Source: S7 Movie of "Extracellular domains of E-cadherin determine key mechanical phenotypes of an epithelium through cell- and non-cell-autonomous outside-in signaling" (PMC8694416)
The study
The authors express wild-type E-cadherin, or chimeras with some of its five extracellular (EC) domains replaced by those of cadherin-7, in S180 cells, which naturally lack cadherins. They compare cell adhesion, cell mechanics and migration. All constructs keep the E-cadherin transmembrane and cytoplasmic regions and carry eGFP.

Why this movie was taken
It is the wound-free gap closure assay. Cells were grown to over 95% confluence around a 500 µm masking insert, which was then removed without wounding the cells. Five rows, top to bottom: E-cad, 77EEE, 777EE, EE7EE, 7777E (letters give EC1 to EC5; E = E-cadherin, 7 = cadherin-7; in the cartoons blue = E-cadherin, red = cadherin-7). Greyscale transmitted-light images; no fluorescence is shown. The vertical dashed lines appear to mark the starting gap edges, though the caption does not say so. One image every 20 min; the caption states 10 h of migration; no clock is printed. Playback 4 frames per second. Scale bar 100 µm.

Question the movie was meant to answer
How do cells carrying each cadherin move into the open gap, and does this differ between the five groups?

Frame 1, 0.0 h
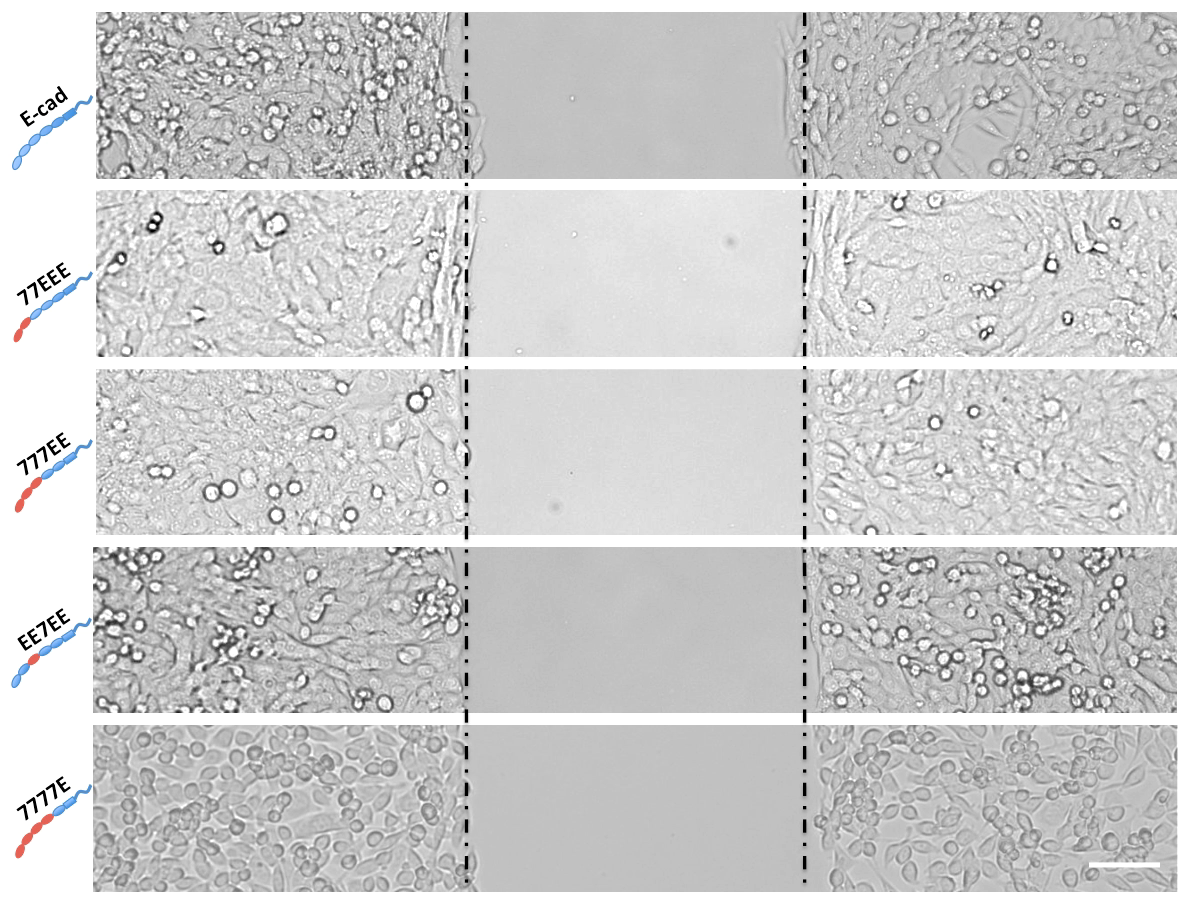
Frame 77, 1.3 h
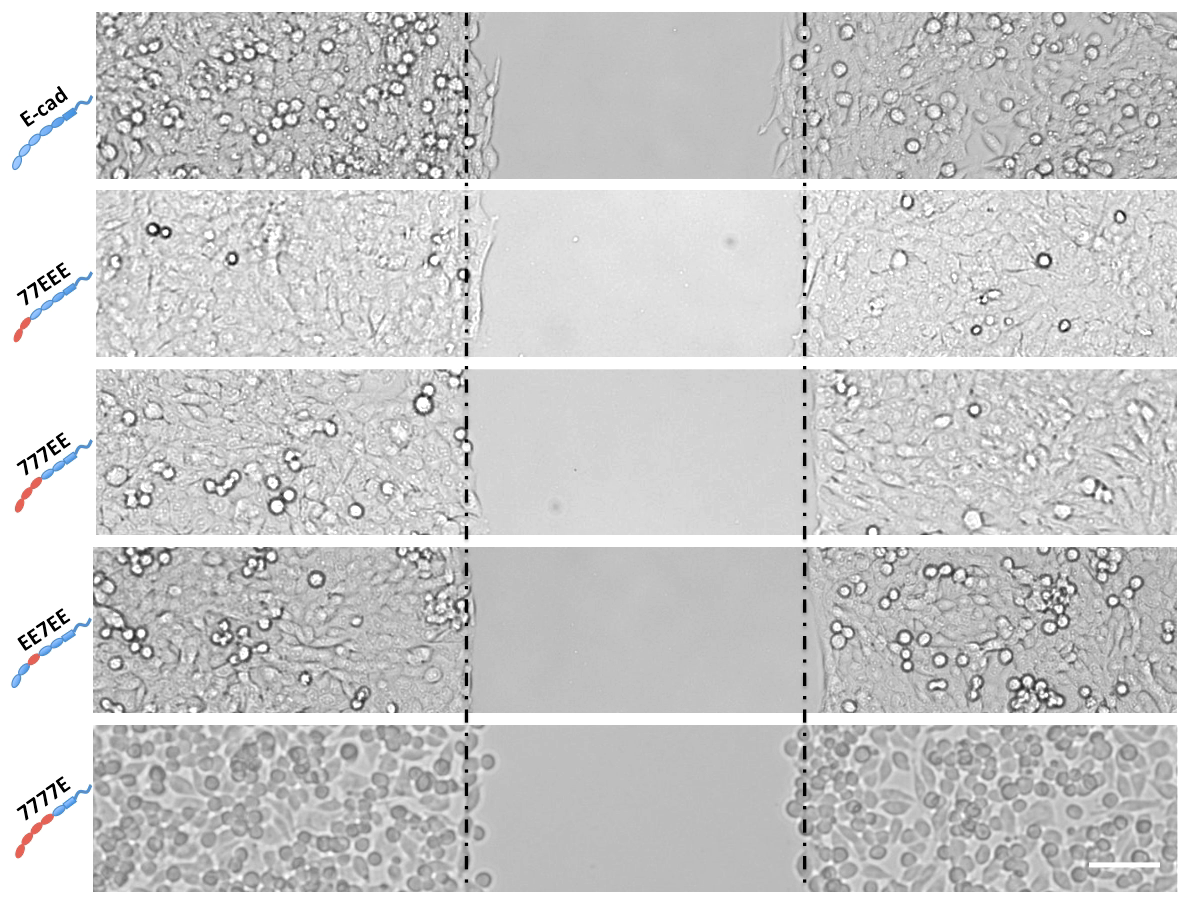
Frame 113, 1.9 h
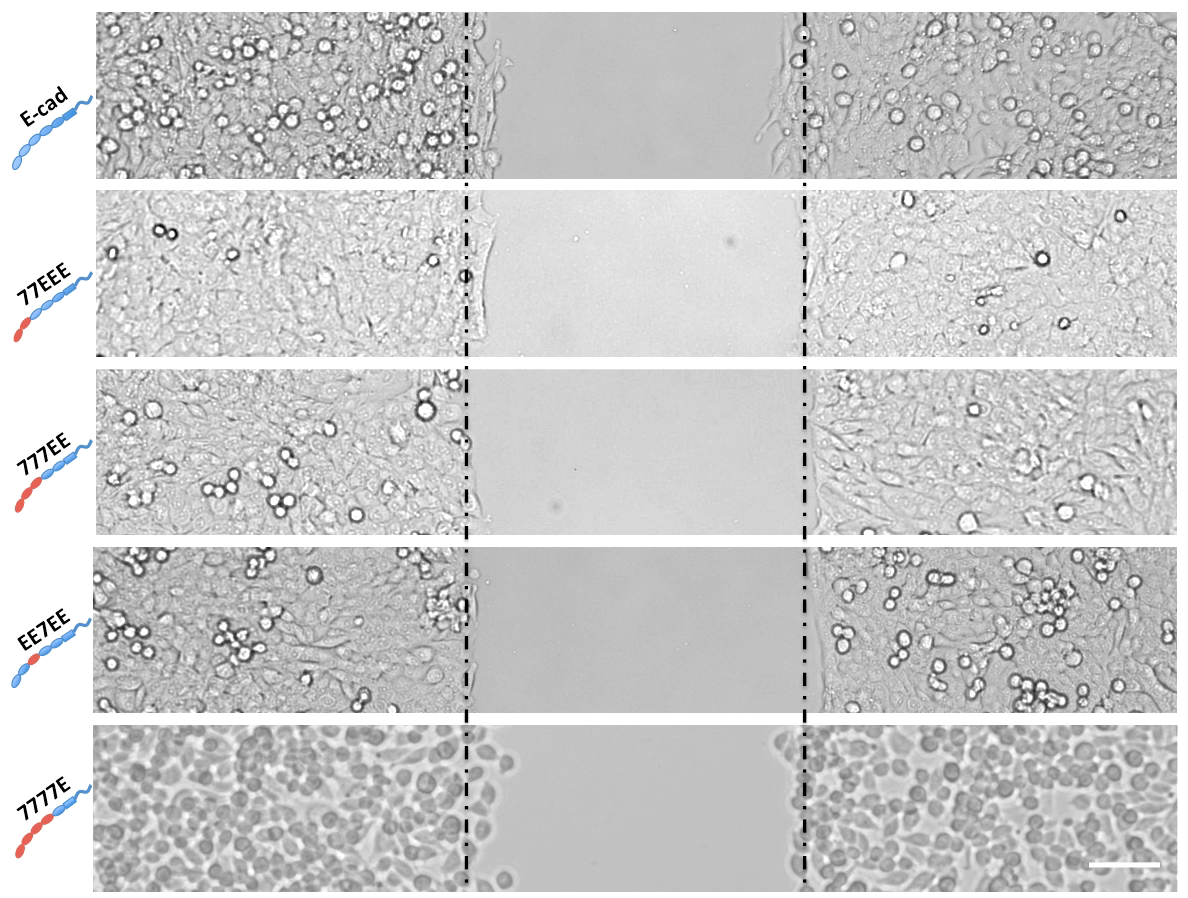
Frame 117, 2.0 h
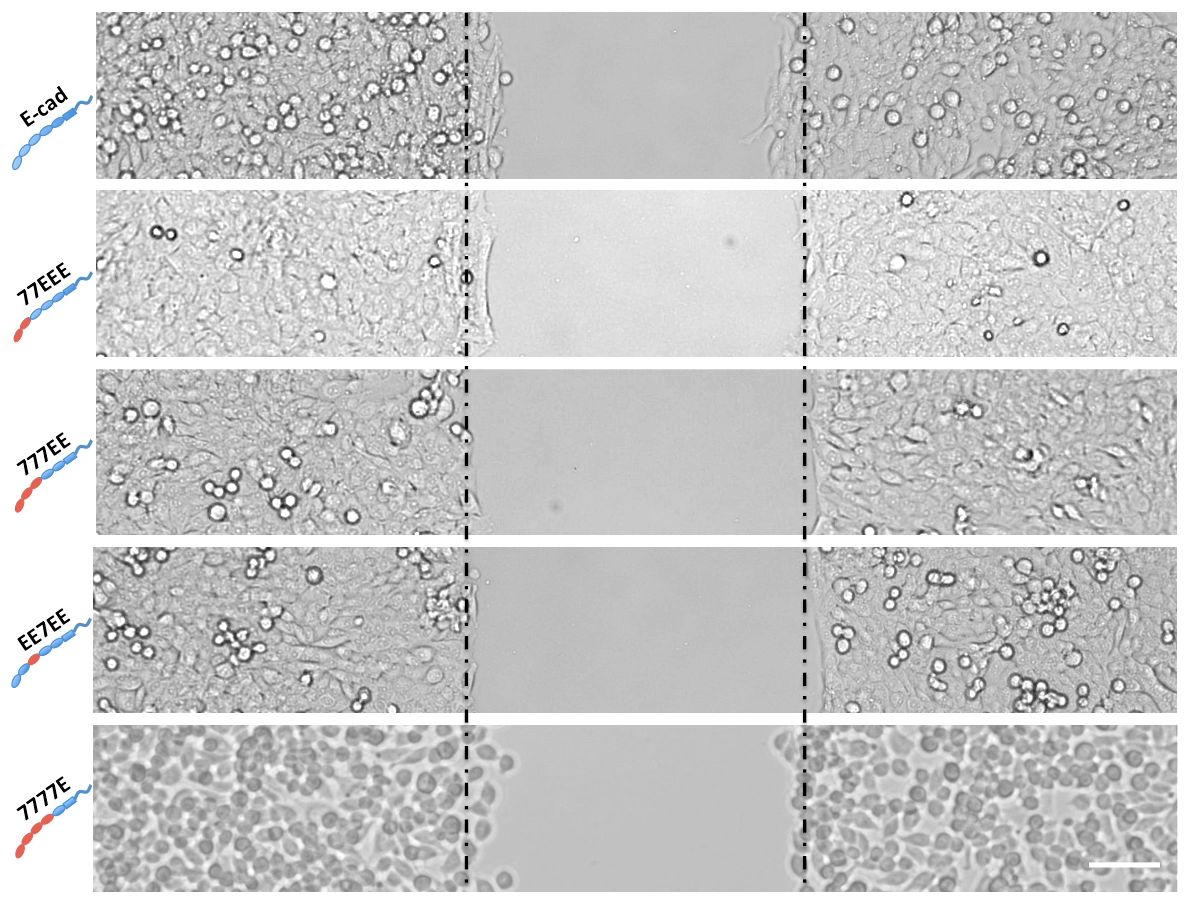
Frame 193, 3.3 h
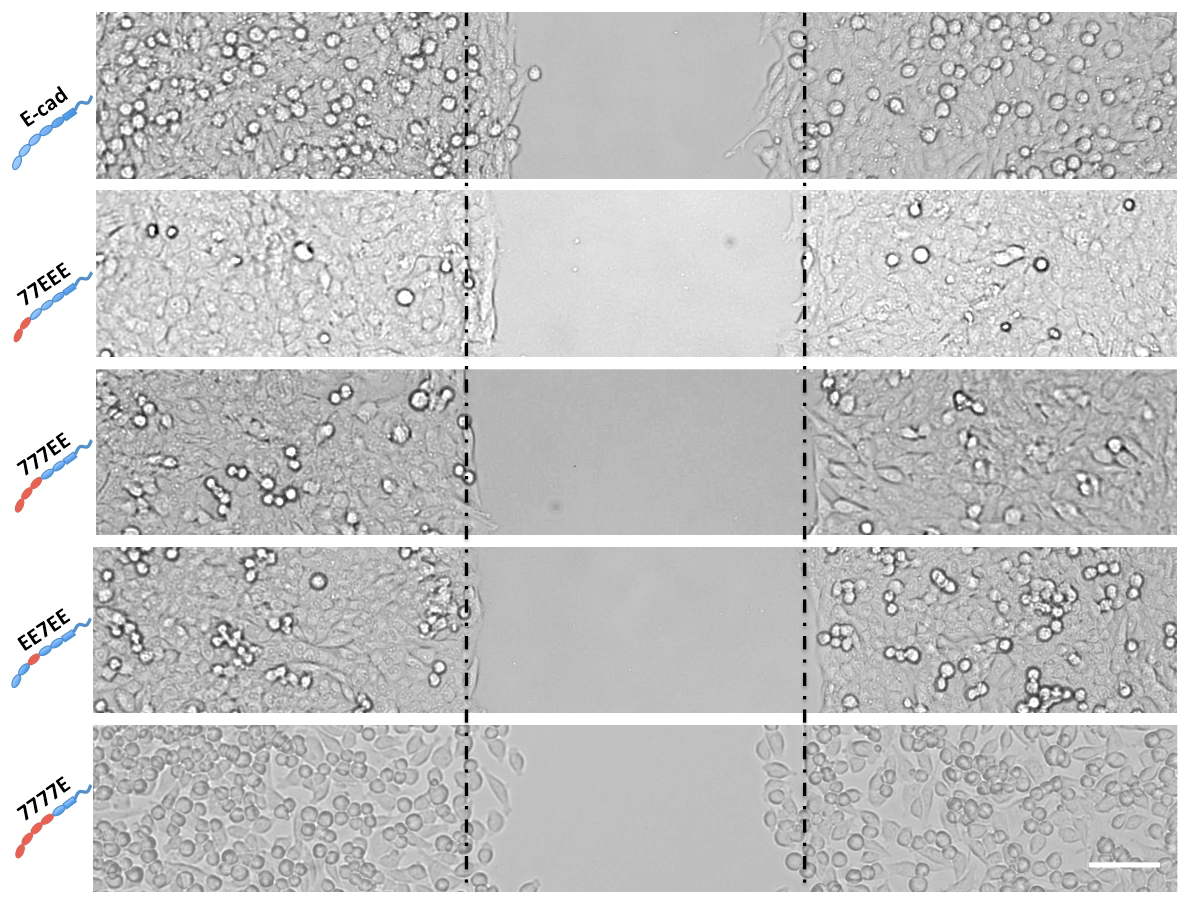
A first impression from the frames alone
77EEE front advances while landmarks in the sheet behind it stay put, so motion seems confined to the front rows. Seen: a granular patch in the layer keeps the same position relative to the field from start to end, while the front ahead of it moves inward by very roughly 150 µm. A dark round cell near the starting edge seems to shift only about a third to half as far as the front, although its identity is not certain in every image. Inference: the gap narrows mainly by spreading, stretching and division of the first few rows, with displacement decaying over a short distance, and the whole sheet does not slide. In other cohesive epithelia, motion often reaches many rows back, so a short decay length would mean that 77EEE contacts hold the margin together but pass little pulling force rearward. This could also make closure slow. Caveat: the patch may be debris fixed to the substrate, and round cells are imperfect tracers.

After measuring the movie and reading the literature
77EEE sheets stretch behind the gap edge
In one filmed field of cells carrying the 77EEE cadherin, movement into the gap fades gradually over a few hundred micrometres behind the edge instead of stopping after the front rows, and this film does not show that it fades sooner than in normal E-cadherin cells.

The reader saw the 77EEE edge move into the gap while a granular patch about 275 µm behind stayed put, and inferred that only the front rows move because 77EEE junctions pass little pull rearward. What could not be tested comes first: the movie has one field per construct, no nuclear label and no force data.

The front is as described: the two 77EEE edges advance about 129 and 118 µm after removing a small stage drift. The patch is a poor witness. Its centroid wanders over 65 px as round cells appear and vanish in it, while the monolayer around it travels 24-35 µm toward the gap in 3 of 3 bands, 16-27 µm after drift. The opposite sheet moves the opposite way, which drift cannot do. Most separately tracked round cells 125-190 µm behind the right edge also move inward, though some deeper ones barely do. A dark cell near the left edge covers 0.5-0.75 of the front's distance; its identity is uncertain where two cells meet.

So motion in this field is a gradient: 95 µm at the starting edge, 56 µm at 100 µm, 30 µm at 200 µm and 22-28 µm at 250-400 µm. The reader is right that the sheet does not slide as a block and that most extension lies near the edge, within about 200 µm. How spreading, division and release of crowded edge cells share in it is untested.

The claim that the reach is short for 77EEE is not supported, but neither is strict equality with E-cadherin. The distance at which displacement halves is 130 µm in 77EEE and 140 µm in E-cad, or 120 and 130 µm at the same advance. A single exponential makes 77EEE the longer (196 v 120 µm); an exponential with a constant floor makes it the shorter (91 v 154 µm). The far-field share is clearly larger in 77EEE on only one of two sides. E-cad data are weaker because loose round cells cover the sheet; masking them leaves 15% of vectors. The method itself recovers imposed decaying flows on both textures and finds little motion in the two slow chimeras. Displacement does not measure force, so the proposed cause of slow closure stays open.

The paper plots covered area and front speed only (Fig 6; text). Velocity falling away from a free edge is well known in expanding epithelia (PMC5990758), and a force correlation length near 170 µm has been reported (PMC6110746). What remains is a depth profile for one new construct, worth measuring across the authors' 17-20 fields.

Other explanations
1. Motion confined to a few front rows, sheet behind static: against, far tissue moves inward on both sides; for, some deep round cells barely move and the patch looks fixed. About 7%.
2. A truly shorter decay in 77EEE, as the reader proposed: for, the exponential-plus-floor fit (91 v 154 µm); against, equal half-distance and the opposite result from a single exponential. About 25%; weak force transmission as its cause untested.
3. The patch is debris, or a place where cells die, round up or pile up, with the sheet flowing past: fits a centroid near 270 while neighbours move, and dark cells coming and going. About 65% as the reason it looked fixed; otherwise a region re-identified by eye. What it is was not determined.
4. Stage drift: real (8 µm x) but same-signed on both sides, so cannot make opposite inward motion.
5. Release of edge cells compressed by the insert: plausible early contributor, not separated.

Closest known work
Nearest: PMC5990758 (opened), expanding monolayer without proliferation; velocity falls and density rises away from the front, near zero far back, and its introduction cites earlier work for velocity decreasing with distance to the front. Same: graded stretch behind a front. Differs: no cadherin comparison, millimetre scale. Left as new: only the depth profile for these cells and constructs.
PMC6110746 (opened): force correlation length about 170 µm in MDCK/HaCaT; similar length, but it is stress, and no cadherin chimeras.
PMC8694416 (source, opened): front and area only.
PMC8307614 (abstract only): adhesion strength tunes coordination in keratinocyte sheets, under electrotaxis.
Searches for depth-resolved motion in S180 or cadherin-7 chimera sheets gave none (title/abstract search only).

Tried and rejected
A first front finder failed near the dashed lines and for slow rows; its replacement is unusable for E-cad after contact. A first flow script returned nothing. Patch centroid too unstable for a velocity. The faint dark spot used first as 77EEE drift reference was dropped for a bright speck. Round-cell tracks near x 460-473 and 797-811 are the dashed lines and were ignored. 7777E flow discarded (14% valid). A larger far-field share in 77EEE, claimed in the earlier draft, is withdrawn: clear on 1 of 2 sides only. Masking loose round cells leaves only 15% valid vectors in E-cad (48% in 77EEE), so it is a weak check. Cell area and divisions not measured.

